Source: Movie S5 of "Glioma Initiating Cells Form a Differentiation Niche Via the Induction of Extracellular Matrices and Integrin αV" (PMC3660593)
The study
The authors grew clones of glioma initiating cells (GICs) from tumours of malignant glioma patients. The clones are kept as floating spheres in serum-free neural stem cell medium; adding serum is the authors' standard stimulus for differentiation. They test what integrins and extracellular matrix do in the response to serum.

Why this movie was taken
It is one of a set of time-lapse films of serum-stimulated spheres with integrin-blocking antibodies or short peptides. Here the spheres were pre-treated for 30 min with DGEA, an integrin-binding peptide, then seeded on a non-coated dish in medium with 10% fetal calf serum. Companion films use the control peptide GRGESP and the RGD peptide GRGDTP. Single panel, greyscale transmitted-light view, no fluorescent marker described; Olympus IX81 microscope with CO2 chamber. The printed clock, apparently h:min:s, runs from 00:00:00 to 22:01:08 over 79 frames, about 17 min apart if evenly spaced. Which GIC clone is shown and the scale are not given.

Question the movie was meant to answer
In serum with DGEA peptide, do the sphere's shape, its attachment to the dish or the positions of its cells change over about 22 h, and if so how?

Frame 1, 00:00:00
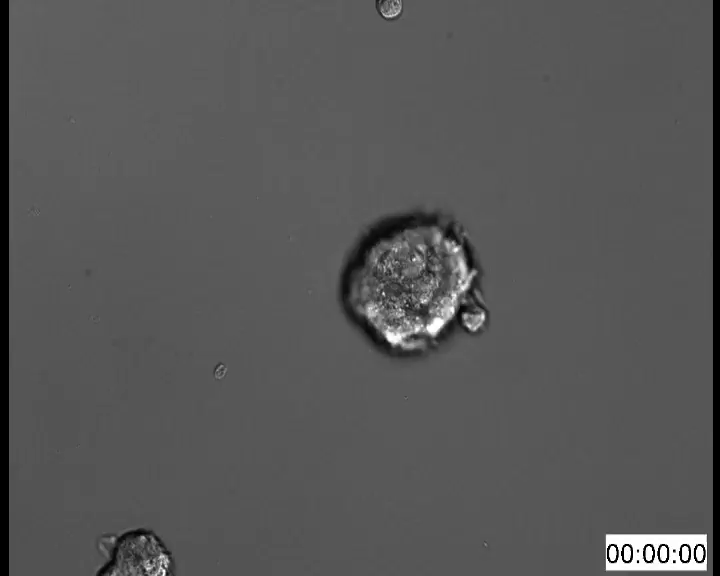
Glioma initiating cells kept in serum-free medium hold together as floating spheres, largely through cell-cell adhesion and whatever matrix they deposit among themselves. Serum changes this balance: it supplies growth factors and lipids that push the cells toward differentiation, and it brings fibronectin and vitronectin, which in other cultures coat bare plastic and give integrins something to grip. A sphere that engages such a coat would be expected to flatten as its outer cells spread and crawl outward. DGEA is a collagen I motif known from other work to compete for α2β1 integrin, whereas RGD peptides target the fibronectin and vitronectin receptors. The film therefore asks whether occupying DGEA-sensitive integrins is enough to hold back the serum response, or whether other integrins can carry it.

At the start the sphere is still compact and nearly round, with a thick, steep edge that casts a dark rim and cells too tightly packed to tell apart. One or two small rounded cells cling loosely to its flank, and a second cluster and a few isolated round cells or fragments lie nearby. No cell extends a lamella onto the dish, so the sphere has probably only settled; whether it has any adhesive contact underneath cannot be judged from one frame.

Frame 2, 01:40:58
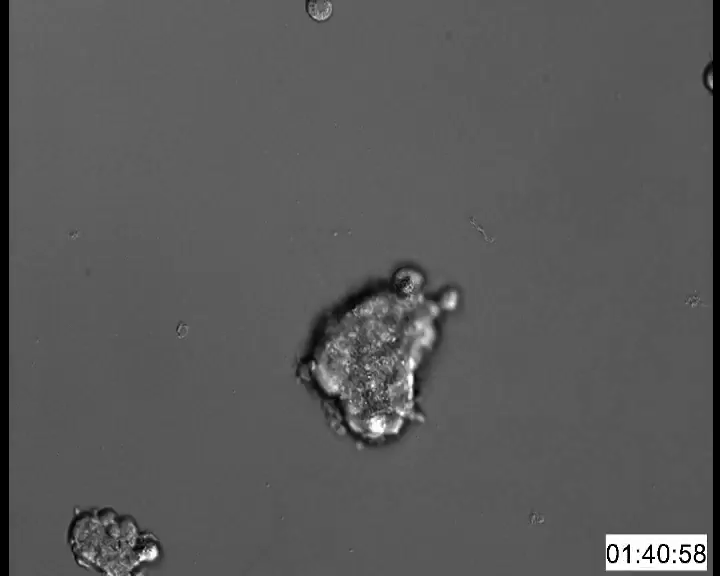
The glioma initiating cells have not yet anchored: their sphere has moved roughly half its own diameter and changed outline without spreading onto the dish. The neighbouring cluster and isolated cells have also moved, by different amounts and in different directions, which argues against a stage shift and for loose bodies being carried or rolled by the medium. Any adhesion formed so far is therefore too weak to hold them.

The once nearly round sphere is now longer and lobed, with rounded cells bulging from its margin, and the second cluster also looks knobbly. Its surface cells may be loosening or rearranging their contacts, but a rolling, uneven aggregate would show a new profile too, and it may have picked up drifting cells. The steep dark rim persists and no broad lamella appears; one short projection is ambiguous. Delayed attachment would fit DGEA interference, but this early it could equally reflect the time serum proteins need to coat the plastic.

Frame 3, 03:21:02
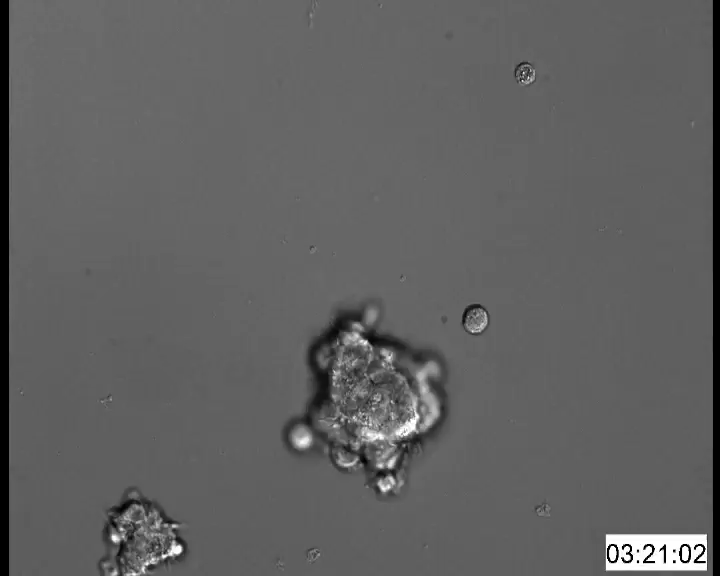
The surface cells of the main aggregate are now less tightly packed, but the aggregate still has not spread on the dish. More rounded cells stand out from its margin, separated by deeper clefts, and some are blurred, so they probably sit above or below the focal plane. The smaller cluster has also become more ragged. Similar change in both makes rolling alone a weaker explanation, although turning or capture of drifting cells could still contribute. Serum may be weakening cell-cell cohesion or raising actomyosin contractility, as serum lipids do in other neural cells; shedding of unhealthy cells remains possible.

The aggregate's position shifts less than before, but it and the smaller cluster both still move, so firm anchorage is not established. Fine spikes on the smaller cluster could be filopodia probing the surface, though nothing shows that they grip. Isolated cells remain round, and no broad lamella appears at either aggregate. This still fits DGEA interference, but slow attachment would look the same.

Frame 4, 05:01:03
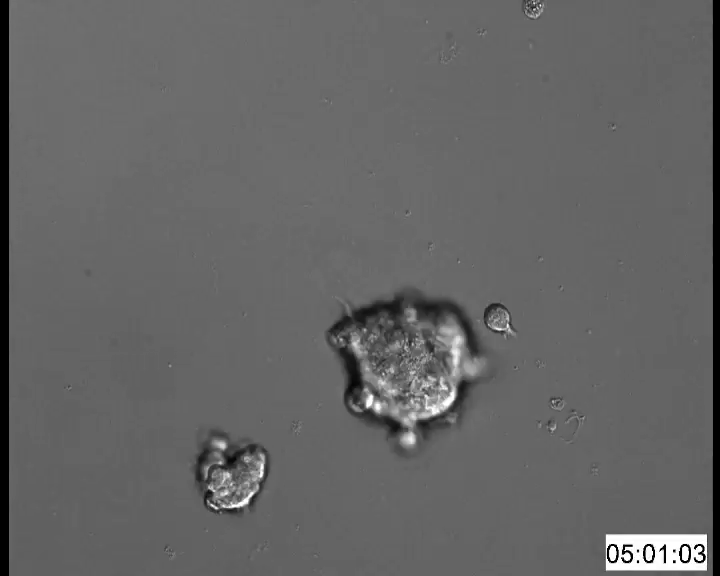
The glioma initiating cells are still cohering with each other rather than gripping the dish. The main aggregate has drawn back into a more compact, rounded body with fewer protruding cells, and the smaller cluster is now a smoother, bean-shaped mass with a deep notch. Surface cells may have been pulled back in by cell-cell adhesion and cortical actomyosin tension, although turning could hide or reveal lobes. Either way, this weakens my earlier suggestion that serum was steadily loosening the aggregate.

Both aggregates have moved again, the smaller one by more than its own width, and the isolated cells by differing amounts, so lasting anchorage is still unlikely. The nearest single cell, if it is the same one, now carries a short, tufted projection, and a thin curved process extends from the main aggregate. These could be early probing protrusions, but a retraction tail, bleb or stuck debris would look similar. No spread lamella has formed by five hours, but a companion sphere with the control peptide GRGESP is equally unspread at 05:30, so this does not yet point to DGEA interference.

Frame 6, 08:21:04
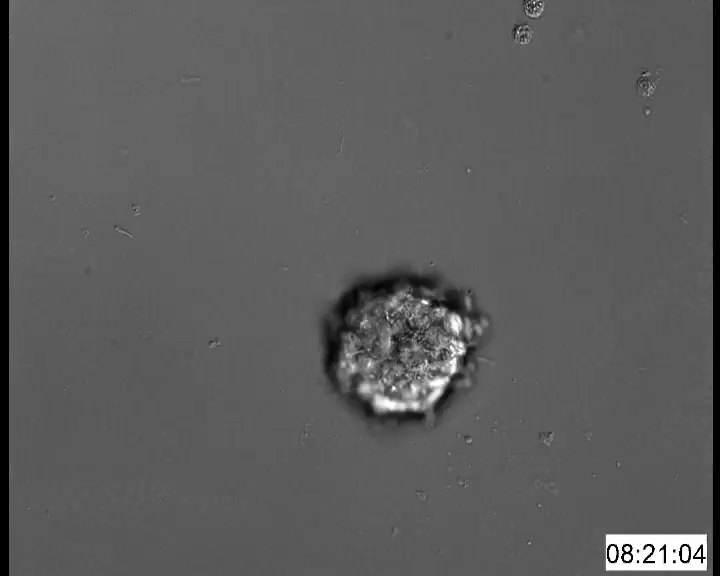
The glioma initiating cells have again pulled into a compact ball instead of spreading. By 06:41 the main aggregate has lost most of its protruding cells and is broad and angular; by 08:21 it is nearly round, with a steep rim and no lamella. Cell-cell adhesion and cortical tension probably round it up, because without strong traction on the dish nothing opposes them, although turning could contribute. Small rounded bodies on one flank may be loose cells, blebs or fragments.

The smaller cluster has gone by 06:41. It may have drifted away or fused with the main aggregate, whose outline is about 13% larger at 06:41 and 7% larger at 08:21 than at 05:01. A cluster roughly half its diameter would add about that much, but turning could do the same, so the frames cannot decide. The single cell with the tuft has also left its place beside the aggregate by 06:41, so its projection gave no lasting grip; a cell at the field edge may be the same one.

The main aggregate itself now shifts only slightly, so a weak tether is possible, but so is its greater weight. One distant round cell holds its place, perhaps attached without spreading. A companion sphere with the control peptide GRGESP is also still compact at 08:50, so a lag past eight hours looks usual for serum-stimulated spheres and is not in itself evidence of DGEA interference.

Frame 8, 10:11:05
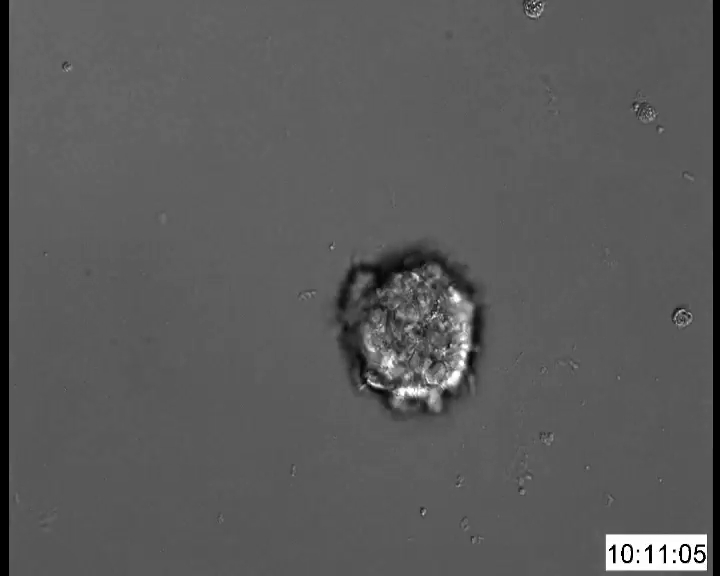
The glioma initiating cells remain in a cohesive, thick aggregate, but its surface is active again. The near-round ball of 08:21 is squarer by 10:01, with cells bulging at its shoulders. Ten minutes later one shoulder has flattened while the other stands out as a rounded lobe. A spike and bright fold low on one flank seem to persist through that change, so local protrusion and retraction, by blebbing or cortical contraction, probably contributes along with any turning. The rounding at 08:21 was therefore one phase of a fluctuating outline, not a settled state.

Short spikes at the margin may be filopodia or retraction fibres, but no lamella follows them and the dark rim stays steep. The aggregate drifts only a small fraction of its diameter while fragments beside it hold still, so a weak tether remains possible. Among the isolated cells, one round cell still holds its place, while others move, appear or leave. Motile surfaces without spreading suggest that stable traction, rather than cytoskeletal activity, is lacking. A GRGESP control sphere is likewise compact with short marginal spikes at 10:30, so DGEA need not be the cause.

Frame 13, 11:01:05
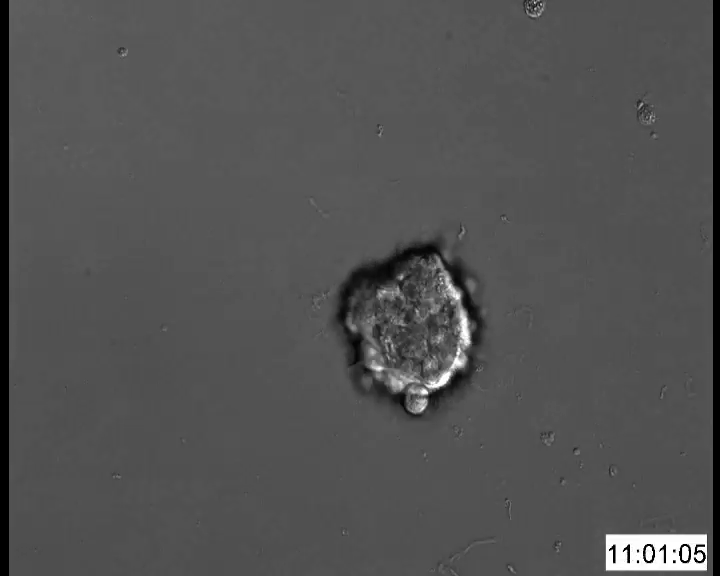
The glioma initiating cells stay bound in one thick aggregate while its surface keeps remodelling, still without spreading. The raised shoulder is drawn in by 10:31, and by 10:51 the mass is a smooth ovoid of tightly packed cells. Ten minutes later a notch has opened on one flank and a discrete round cell stands out from the lower pole. A round body lay near that pole at 10:51, so this cell may have moved along the margin, been turned with the aggregate or been captured from the medium. Its roundness suggests weak contact with its neighbours, as in extrusion, mitosis or ill health, but does not tell which.

The aggregate wavers slightly but ends almost where it began, while small debris drifts past and a round cell leaves the field. This strengthens the case for a weak tether, though weight could also hold it. Marginal spikes still lead to no lamella, so any contact has not become the traction needed for spreading. A GRGESP control sphere is only slightly ahead at 11:00, with short fringes but no broad feet, so there is still no clear sign of DGEA interference.

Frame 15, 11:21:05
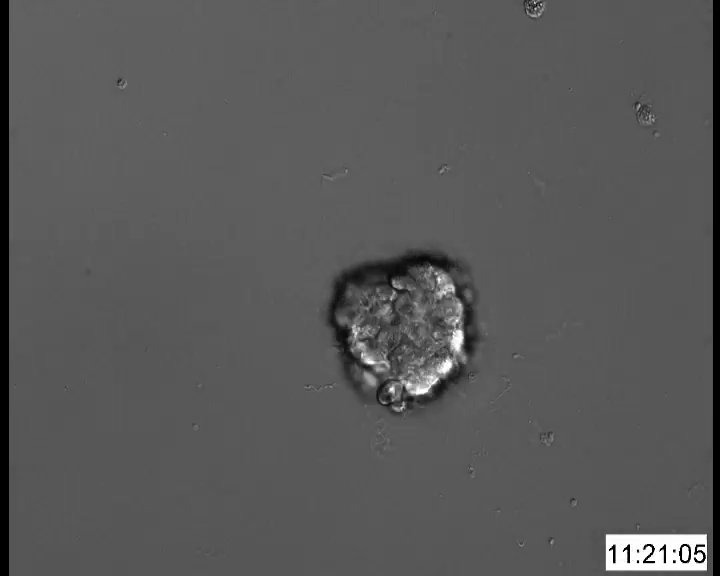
The most informative change is in the round cell at the aggregate's lower pole, which may be dividing. It stays spherical, shows a sharp diagonal band across it at 11:11, and by 11:21 is a dark-rimmed body with internal partitions and a smaller round body beside it. A metaphase plate followed by cytokinesis would fit this shape and timing, but the unequal bodies could equally be apoptotic blebbing or two overlapping cells, and without a DNA marker I cannot choose.

The main aggregate remains cohesive while its surface cells rearrange: it is angular at 11:11, then blunter and broader, with bulging cell outlines clearer across its face. Turning or focus could contribute. It shifts only slightly, and two isolated cells and a small clump hold still while fragments drift past, so weak contact with the dish is plausible for them too. None extends a lamella, so retention, by adhesion or weight, still has not become spreading.

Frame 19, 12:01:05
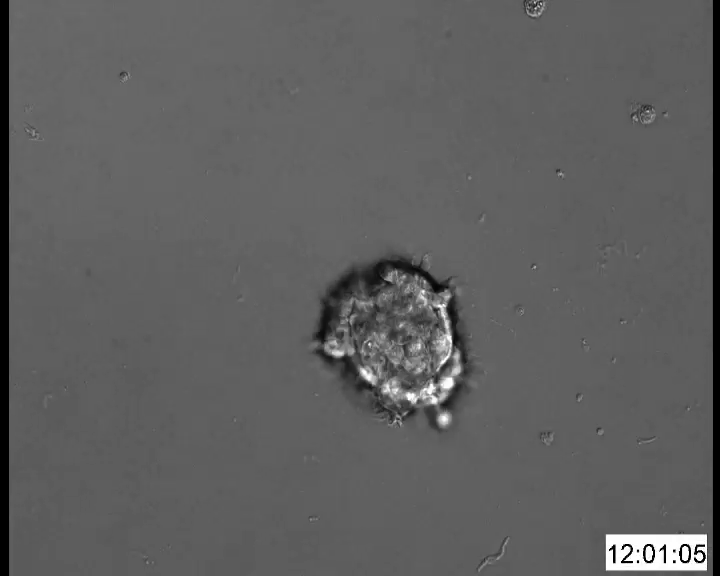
The aggregate's marginal cells are becoming more protrusive, but they still do not convert this into spreading. Fine spikes come and go around the rim, a tuft at the lower pole persists from 11:51 to 12:01, and a pointed projection now stands at one shoulder. These could be filopodia or retraction fibres, though stuck debris could mimic the tuft. Cells also bulge from one flank above a notch that opens by 11:51, leaving a rounded core partly ringed by outer cells. Local actomyosin contraction and loosened contacts may produce this, as may turning or focus.

The lower-pole cell loses its clear spherical outline by 11:31, leaving small, irregular bodies and then a blurred one at 11:41. No matched daughters appear, which weakens my division suggestion. The tuft then stands at the same spot, so the cell may have settled and begun to send out protrusions, although blebbing or fragmentation beside a neighbour's protrusion would look similar. A blurred round body beside the rim at 12:01 cannot be traced to it.

The aggregate shifts only slightly, and two round cells and the clump hold still as debris drifts. A GRGESP control sphere is a little further on at 12:00-12:10, with short feet at its rim, so some DGEA interference is possible, but the difference between these single spheres is small.

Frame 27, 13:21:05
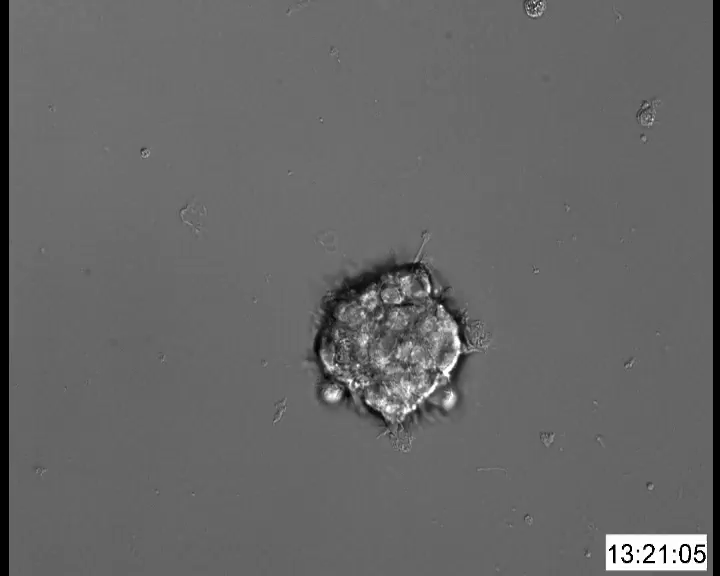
The aggregate's marginal cells are now holding a few protrusions in place, the best sign so far of local grip on the dish. A thin process is faint at the upper margin at 12:11 and clear by 12:21, then lengthens and persists to 13:21 with a small knob at its tip. The tuft at the lower pole stays put while the cells behind it change shape, ending as a small frilly fan. A similar fan appears on one flank by 13:11. These may be filopodia and small ruffling lamellae using DGEA-insensitive integrins, although captured debris could mimic the fans. My earlier "no lamella" may therefore need softening.

The main body does not flatten: its steep rim persists and its breadth barely changes. The flank notch closes, probably through cell-cell adhesion and cortical tension, and ring-like bulges at 12:11 and 13:11 are gone by the next view, as blebs would be. One rounded body shifts up the rim and back, while another emerges on the opposite flank, suggesting loosely held cells. A GRGESP control sphere already has two broad feet at 13:00, so this sphere is somewhat behind. That could be partial DGEA interference, but the control sphere is larger and one of each cannot separate drug from sphere.

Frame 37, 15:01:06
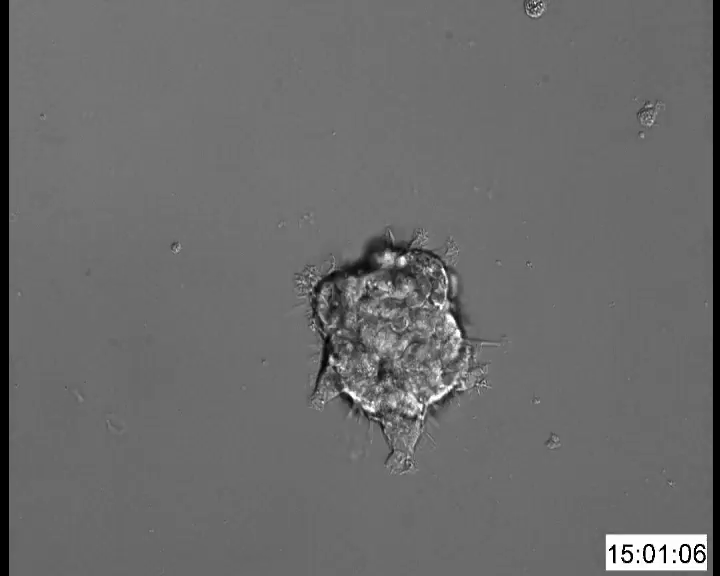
The glioma initiating cells are now gripping the dish at several points and pulling on it. The lower-pole fan grows from a frill into a broad, tapered foot with a ruffled tip by 14:11 and lengthens to 15:01, probably the leading end of one or more cells moving out. A second foot appears on the lower flank by 13:41 and persists. Between these feet the margin is drawn straight or concave by 14:11, as expected if actomyosin tension pulls against fixed adhesions. Captured debris, which I had allowed for the fans, now looks unlikely.

Grip is still being remodelled: the opposite flank's fan sharpens into a spike by 14:11, but by 15:01 only a thin straight fibre and small branched fans remain there, suggesting partial release. New frilly fans form along the upper shoulders.

The core stays thick and cohesive, and the isolated cells remain rounded. DGEA therefore does not abolish attachment. RGD-binding integrins, notably αV, probably carry it, because companion spheres with GRGDTP peptide or anti-αV antibody are still compact at this time. The GRGESP sphere reached similar relative growth about an hour earlier, but it and the IgG control sphere differ by more than that, so a DGEA delay is not shown.

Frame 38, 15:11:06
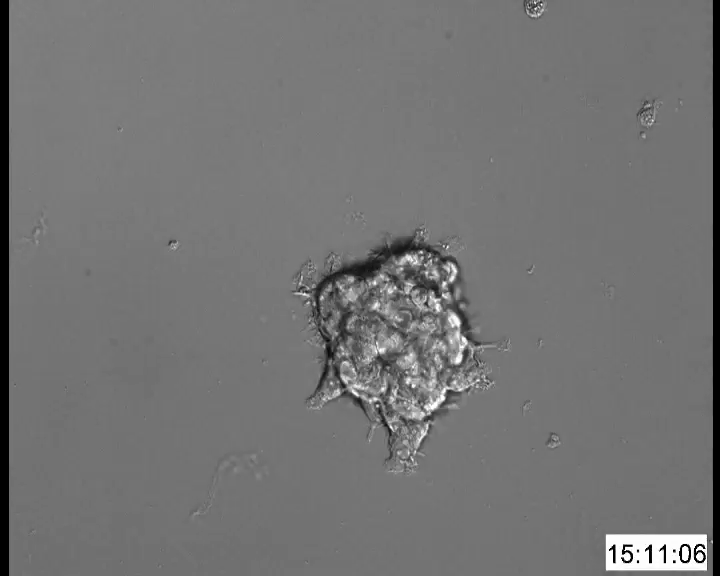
The aggregate's feet hold fast while the cells above them keep shifting, as expected if marginal cells have anchored but the core is still free to contract and rearrange. Over these ten minutes the tips of the lower-pole and lower-flank feet barely move, yet the core's surface becomes knobblier, with rounded cells bulging at the upper shoulder and a distinct oval cell near the lower-flank foot. Fixed feet make turning of the whole aggregate an unlikely cause, though a small focus change could sharpen some outlines.

The lower-pole foot narrows at its base and a thin forked process now stands beside it, probably a neighbouring cell's own protrusion. On the opposite flank the thin fibre persists and the branched fans fill into a broader foot, so the release I suggested there was at most temporary. The upper-shoulder fans change shape and a top spike disappears, suggesting less stable contacts.

The thick core has not flattened: grip is growing cell by cell, not yet as collective spreading.

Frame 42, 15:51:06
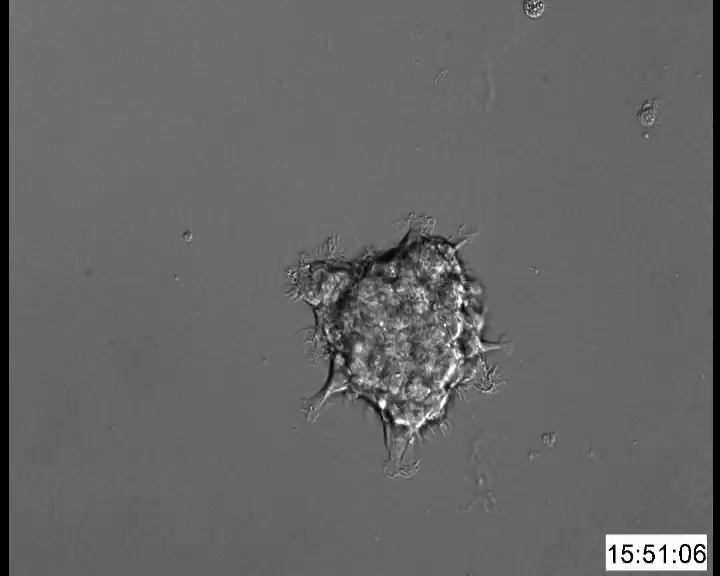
The glioma initiating cells are extending their grip around the whole margin, and one is beginning to separate from the core. At the upper shoulder beside the opposite flank from the branched foot, a rounded cell becomes distinct by 15:41. By 15:51 it sits farther out behind spiky fans, with a cleft behind it, as if its traction on the dish is starting to exceed its hold on neighbours. The top fan also persists and gains a pointed, taut base, so I was too quick to call the upper-shoulder contacts less stable.

The lower-pole foot keeps its tip on the dish while its thick cell contents withdraw toward the core by 15:41, leaving a thin, flat sheet edged by fibres. Actomyosin contraction probably pulls the cell body back against a holding adhesion. A round cell bulges at the other upper shoulder at 15:21–15:31, then flattens back or turns out of view.

The core remains thick and the isolated cells rounded, so DGEA-treated cells can anchor and pull, but collective spreading has not followed.

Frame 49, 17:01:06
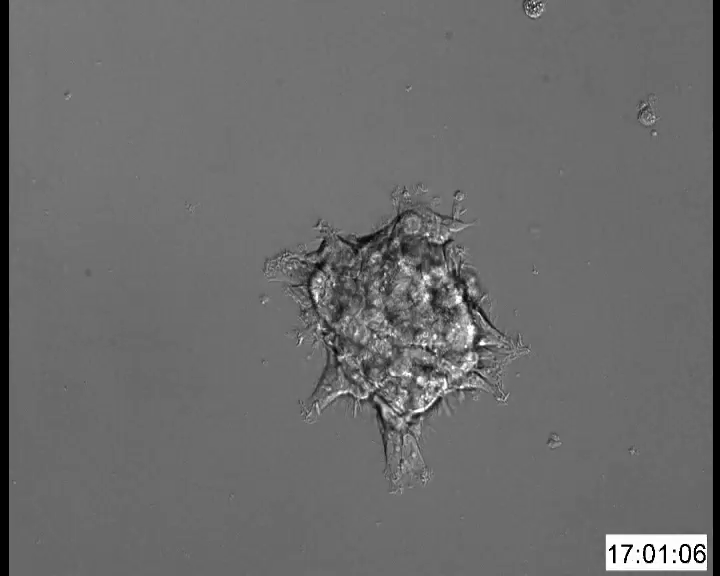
The glioma initiating cells are starting to turn point-like grip into outward movement of the aggregate's edge. Opposing feet now reach farther in all directions, so the attached span grows by about 15%. The lower-pole foot, a thin sheet at 15:51, broadens and fills with granular contents by 17:01, as if cell body material is flowing back into it. At the top, a cell with a round, nucleus-like outline emerges by 16:51 and then bridges the top fan and the neighbouring spike with a taut, concave edge. Spikes on the branched-foot flank become webbed into triangular sheets, probably by Rac-driven actin growth between fixed adhesions.

The upper-shoulder cell did not separate, as I had suggested: its cleft closes while its foot extends, so it probably pulled neighbours along through cell-cell adhesion.

The core is becoming star-shaped and its rim less uniformly steep, so some flattening is likely, though it remains thick. The isolated cells stay rounded. DGEA has therefore not prevented early collective spreading here.

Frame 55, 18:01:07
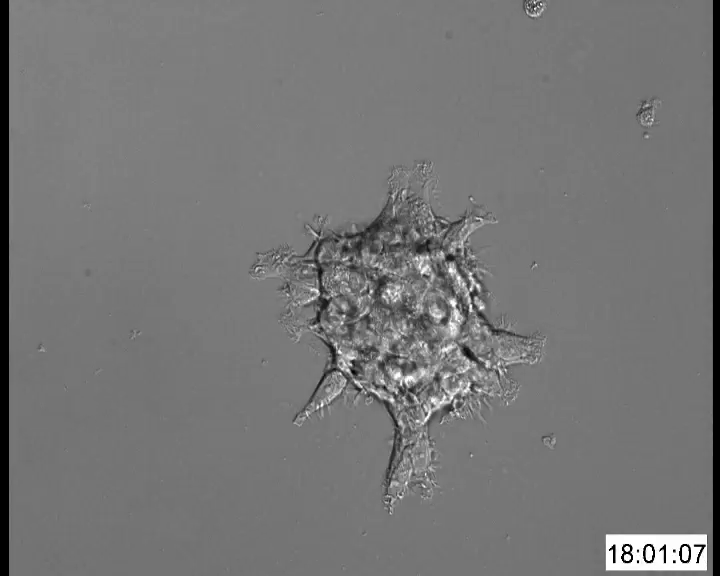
The glioma initiating cells are now sending individual cells outward while most of the aggregate stays in the core. Tips at opposite ends advance, so the attached span grows another 10-15%, but the core itself barely widens. The flattening I suggested at 17:01 is therefore not yet clear; most of the gain is marginal protrusion.

The top cell's fan lengthens steadily into a broad, forked sheet, and its bridge to the neighbouring spike opens into two separate protrusions. The lower-flank foot narrows from a webbed triangle by about 17:21, then an oval body occupies it by 18:01, as if a cell is moving into its own process and taking a spindle shape. The lower-pole foot's lengthwise seam, faint at 17:01, sharpens as its tip forks in two by 17:21-17:31, so it probably contains two cells. The branched foot fills into a wide sheet.

A round cell bulges from that flank at 17:21-17:41, then flattens back. The isolated cells stay rounded, so being in the aggregate, or better health, may favour spreading. Serum-driven outgrowth evidently proceeds despite DGEA, probably through other integrins.

